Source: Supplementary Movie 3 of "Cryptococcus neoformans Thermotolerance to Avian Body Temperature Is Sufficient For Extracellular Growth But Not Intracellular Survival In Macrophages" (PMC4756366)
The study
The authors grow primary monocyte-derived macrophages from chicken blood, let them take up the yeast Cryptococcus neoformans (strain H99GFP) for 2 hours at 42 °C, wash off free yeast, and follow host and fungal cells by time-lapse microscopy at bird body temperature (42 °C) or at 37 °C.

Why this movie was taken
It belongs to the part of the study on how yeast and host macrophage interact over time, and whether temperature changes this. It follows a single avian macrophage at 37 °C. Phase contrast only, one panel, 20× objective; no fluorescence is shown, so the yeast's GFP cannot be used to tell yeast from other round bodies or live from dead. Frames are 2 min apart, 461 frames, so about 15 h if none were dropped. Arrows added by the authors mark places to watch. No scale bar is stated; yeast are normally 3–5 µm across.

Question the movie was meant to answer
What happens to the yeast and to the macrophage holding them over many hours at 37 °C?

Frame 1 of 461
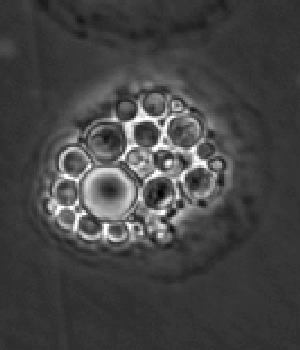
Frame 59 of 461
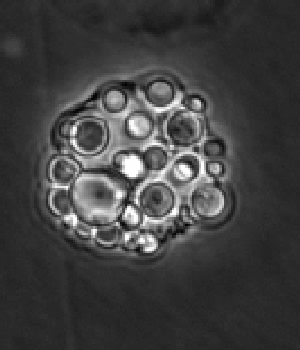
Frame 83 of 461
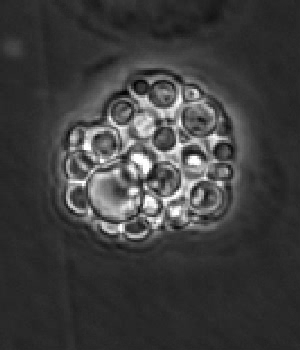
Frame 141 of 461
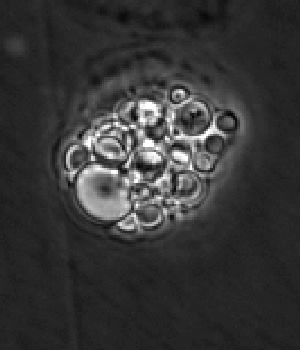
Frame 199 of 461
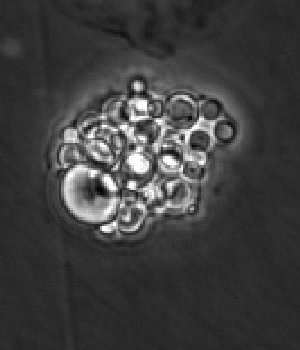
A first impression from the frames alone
Mother and daughter appear separated by host cytoplasm, yet leave within minutes of each other. Frames: by frame 106, and still in frames 119 and 132, pale host cytoplasm lies between the dark daughter and grey mother. The gap is a sizeable fraction of a yeast width and no outline clearly encloses both. The mother is outside at frame 133, and the notes have the daughter free by about frame 135. Established: vomocytosis is usually explained by one phagosome fusing with the plasma membrane, and a yeast may share its phagosome with its bud. Inference: the visible gap weakens the shared-compartment explanation in my summary. The alternatives are two phagosomes opening almost together, a phagosome that divided after budding and still exits as a unit, one opening that triggers the next (compound exocytosis), or a local change in the lobe's cortex that frees both. One very wide phagosome whose membrane is invisible in phase contrast remains possible.

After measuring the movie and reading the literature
Separated mother and daughter yeast escape together
In one case, a mother yeast and her newly separated bud, lying about 2.5 micrometres apart inside a chicken macrophage, both left their places in the cell between the same two movie frames; a shared compartment is the likeliest reason, but no membrane was visible to prove it.

What decides this question, a membrane or lumen marker across the gap, cannot be run on a phase-contrast movie, and there is one pair only. Within that limit, the first reader saw a real gap but read too much into it, and misread the timing.

The daughter arises as a small dark bud on the grey mother (visible from about frame 64). Ring fits show the two in contact through frame 96 (gap 0.15 +/- 0.85 px), parting at 97-98, and holding 12.3 +/- 0.5 px from 106 to 131, about 2.5 um by the Fig. 4c bar. The space between is bright and featureless. Phase-contrast brightness mixes halo and thickness, so calling it cytoplasm is an inference the image cannot carry. A dark rim runs unbroken round the outside of both yeasts, but may be only the cell edge.

They do not leave minutes apart. In frame 132 the mother brightens and reaches the rim. In 133 both places are empty. The mother floats above the cell, and a bright body of the daughter's size sits against a small neighbouring yeast, drifting off at 135. Figure 4c marks that body with an arrow as one of the two expelled yeasts.

Three features favour one compartment. The lobe collapses as both leave. Two of two measured neighbours stay, one only 2-3 px from the mother. And the daughter, which shifts towards the mother's exit point at 132, is next seen beyond where the mother had been, as if she followed through the same opening; drift outside could do this too. Supplementary Movie 4 offers a weak check: yeasts separated by pale material are released largely together from what the authors call a large vacuole, though that lumen was unmarked and I did not count exits. A pale gap therefore does not by itself argue against a shared phagosome.

Against it: only the mother brightens at 132, a pale remnant lasts a few frames, the spacing is steadier than two loose yeasts would show, and ring fits are weak for the mother at 132 and the daughter at 133-134. I put a shared phagosome at about 65% and one phagosome triggering or joining a second at about 15%.

The authors show the pair and call it a single vomocytic event; the passages read do not discuss the gap. The nearest earlier work, from two of the same authors, used a lumen dye to show expulsion by phagosome emptying; shared phagosomes are well described. This is best filed as known biology. What remains new is one clear record of budding, separation and joint exit; it cannot show that sibling yeasts leave together more often than chance.

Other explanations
Two phagosomes, the first opening triggering or joining the second (compound exocytosis): about 15%. For: mother brightens first, daughter shifts towards her, steady gap, lasting remnant. Against: nothing shows a dividing membrane, though none would necessarily be visible. Untested.
Local rupture or loosening of the lobe cortex freeing both: about 10%. For: lobe collapse. Against: 2 of 2 measured neighbours stayed; they may have lain deeper or been held.
Two separate phagosomes opening in one interval by chance: about 5%. Only three events are marked in 461 frames, so coincidence is unlikely; not formally modelled.
Body at 133 is a stray yeast, not the daughter: about 3%. Strays do drift through (one group is below the cell at 132) and the fits in 133-134 are weak; but its size matches, the daughter is missing from her place, and Fig. 4c marks it with an arrow.
Gap is unstained capsule and halo, not host material: not exclusive with a shared phagosome, so given no share. Fits the constant spacing; the change from 0 to 12 px over about 10 frames then needs release from the mother plus something pushing them apart. Not tested.

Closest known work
Nearest: PMC2920849 (opened, keyword passages; Johnston and May 2010): dextran is lost suddenly as cryptococci are expelled, read as phagosome-plasma membrane fusion; a phagosome can be enlarged by several cryptococci. Same basic mechanism, with a lumen marker; differs in cell line, and no mother-daughter gap was seen in the passages read.
PMC4756366 (opened): same event, called one vomocytic event; no compartment analysis found.
PMC1988836 (opened, passages): spacious phagosomes with several yeasts, extrusion of many cells; mouse macrophages.
PMC2535564 (opened, passages): yeast phagosomes can fuse into one giant phagosome, so compartments can also merge.
PMC9302974 (opened, passages): clusters of several particles in one phagolysosome; no joint exit found there.
PMC5900056 (opened, my terms had no match): Dictyostelium escape.
PMC5681557 (opening of abstract only): compound exocytosis in mast cells, an analogy for a rival.
Left as new: a single frame-by-frame record of budding, separation and joint exit of one pair. Compound exit of separate cryptococcal phagosomes was not found in five searches of titles and abstracts, which is not proof of absence.

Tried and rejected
Could not be run: membrane or lumen marker, faster 3D imaging, joint-exit rate of sibling against unrelated pairs (only 1 sibling exit).
Dividing membrane in the gap by axis kymograph: none seen, but no known double membrane was put through the same measurement, so this counts for little.
Gap brightness as a cytoplasm test: rejected, as halo and thickness dominate.
Duplicated frames in 80-145: mean differences 4.1-19.7, no exact repeats.
The other two marked events: 2 of 2 release one small yeast while close neighbours stay, so proximity alone did not produce joint exit there; judged by eye.
S4 exit count and gap sizes: not measured.

